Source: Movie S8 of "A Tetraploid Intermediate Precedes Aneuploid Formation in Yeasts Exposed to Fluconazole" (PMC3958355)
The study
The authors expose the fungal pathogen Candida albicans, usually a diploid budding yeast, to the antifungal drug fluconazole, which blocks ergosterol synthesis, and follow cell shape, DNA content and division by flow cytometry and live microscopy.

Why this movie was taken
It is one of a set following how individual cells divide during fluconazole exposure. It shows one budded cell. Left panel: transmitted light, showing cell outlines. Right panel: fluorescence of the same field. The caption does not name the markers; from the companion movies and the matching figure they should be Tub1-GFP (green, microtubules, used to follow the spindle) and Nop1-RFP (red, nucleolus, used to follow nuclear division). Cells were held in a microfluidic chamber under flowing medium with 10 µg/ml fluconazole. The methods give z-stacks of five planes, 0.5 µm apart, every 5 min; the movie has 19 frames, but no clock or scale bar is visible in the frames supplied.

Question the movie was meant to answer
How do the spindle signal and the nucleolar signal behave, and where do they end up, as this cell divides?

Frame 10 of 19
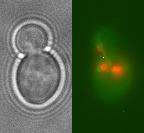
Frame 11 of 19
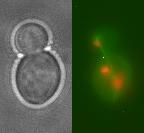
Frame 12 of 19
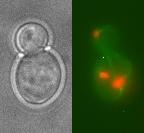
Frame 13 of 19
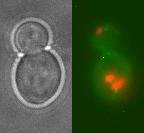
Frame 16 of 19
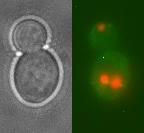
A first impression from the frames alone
The bud receives a persistently small nucleolar share although it has its own spindle pole signal. Seen: the bud's Nop1-RFP mass is much smaller and dimmer than the mother's masses from frame 10 to frame 19, while a Tub1-GFP spot or filament lies near it in most of these frames. Established: Nop1 reports the nucleolus, not chromosome number. Inference: the bud may have inherited fewer rDNA repeats or fewer chromosomes, or its rDNA may assemble less Nop1; the mother probably keeps an excess. The result is in line with aneuploidy arising from extra spindles, but the movie cannot show it. Depth may dim the bud.

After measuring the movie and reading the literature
Bud gets about a fifth of the nucleolus
In one drug-treated yeast cell with two division spindles, only one spindle end entered the bud and the bud held roughly a fifth of the nucleolar signal, whereas buds made by a single spindle usually held about half; the source paper already prints this very cell as its example of the pattern.

What cannot be tested comes first. This movie has no DNA label, no pole marker and no raw z-stack, and it is the only type II division supplied. The claim rests on 1 of 1 cell. Aneuploidy in it is not shown.

The cell, in fluconazole, has two spindle bars beside one nucleolus. The bars lengthen, cross, and then a single filament runs through the bud neck. The nucleolus breaks into two visible mother masses and one bud mass; the mother masses become one by frame 18.

The first reader's observation is right. The bud holds a median 0.185 of the Nop1-RFP in frames 10-19, range 0.156-0.235, or 0.133-0.219 by fitting. The same aperture gives 0.47-0.48 in the no-drug division, 0.48-0.62 in a one-spindle drug-treated cell, and a median of 0.495 in Movie S7, where both spindles cross. The wording about a spindle signal beside the bud mass holds for frames 10-12; later there are mostly several specks.

Two checks added later matter. In Movie S5, where a granddaughter bud visibly holds one of four nucleoli, its share reads 0.199 (0.178-0.239, 14 frames). So a fifth is what one-of-four looks like in this kind of movie, at least in that cell, and I withdraw any shortfall below one quarter. Against me, Movie S6 frame 43 shows that focus alone can drop a share from about 0.5 to 0.32. It recovers, and the spot is blurred then; S8's bud is compact and low in 10 of 10 frames. Movie S7 also has one frame at 0.37. Steady depth loss in S8 is untested.

The best account is that one of four spindle ends entered the bud, so the bud got the nucleolar material at that end (85%). Pole number is inferred from spindle shape. Fewer rDNA repeats or chromosomes in the bud, and an excess in the mother, would agree with this, but Nop1 does not count chromosomes. Reduced Nop1 assembly in the bud is not needed, as the share is low from the neck onward.

The source paper already has it. It names the event type II segregation, cites Movie S8, and counts 6 of 13. Fig 6A prints this very cell, Fig 6B plots unequal histone signal with extra poles, and Fig 10 draws the small bud nucleolus. Fig 5, S2 and S4 show the related trimeras and nuclear collapse. The synopsis repeats the logic; an int1 sep7 mutant shows abnormal Nop1 movement by another route. What is added is a ratio for one cell. Low interest.

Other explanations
1. Depth, focus or display dims the bud with no real inequality. For: S6 frame 43 shows focus can pull a share from about 0.5 to 0.32 in one frame. Against: in S6 it recovers to 0.43-0.48 by frames 45-49, with a blurred spot; S8 stays low for 10 of 10 frames with a compact spot. Steady depth loss cannot be tested without the z-stack. 6%.
2. Small cell, small nucleolus, with equal rDNA. For: bud signal stays flat (fit 6.2-8.2k) while the mother's rises; S5 mother nucleoli exceed those of the smaller compartments. Against: share is already low in frames 10-11; the small S3 bud gets about half. 5% alone; may contribute.
3. Specific loss of rDNA or the rDNA chromosome from the bud beyond one-of-four. The S5 calibration (0.199) removes the apparent shortfall below 0.25. 4% or less; not excluded.

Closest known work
Nearest: PMC3958355 (source, opened in passages and figures): same cell, same event, same reading; differs in measuring histone and SPBs in other cells and giving no Nop1 ratio found here. Left as new: only the ratio for one cell and its S5 calibration. PMC3958336 (opened in full): synopsis, four poles compete and aneuploidy follows. PMC5797091 (opened in passages): int1 sep7 mutant with abnormal Nop1 segregation and trimera-like cells; same marker, different cause. PMC4478532 (not opened, search abstract only): meeting report repeating the multi-spindle account.

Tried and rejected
Saturation as cause (it biases the other way). Bleaching (total red rises). Focus (S6 frame 43 shows it can mimic part of the effect, but only for a moment and with a blurred spot). Bud pole counts after frame 12 (ambiguous). Whole-cell shares in S6 (mother saturated; used only granddaughter versus sister). S5 part of a check discarded: peak threshold was at background level; redone in a check. 6-px values for S8 frames 18-19 (ring inside the mother mass). Earlier reading of a shortfall below one quarter withdrawn after a check.

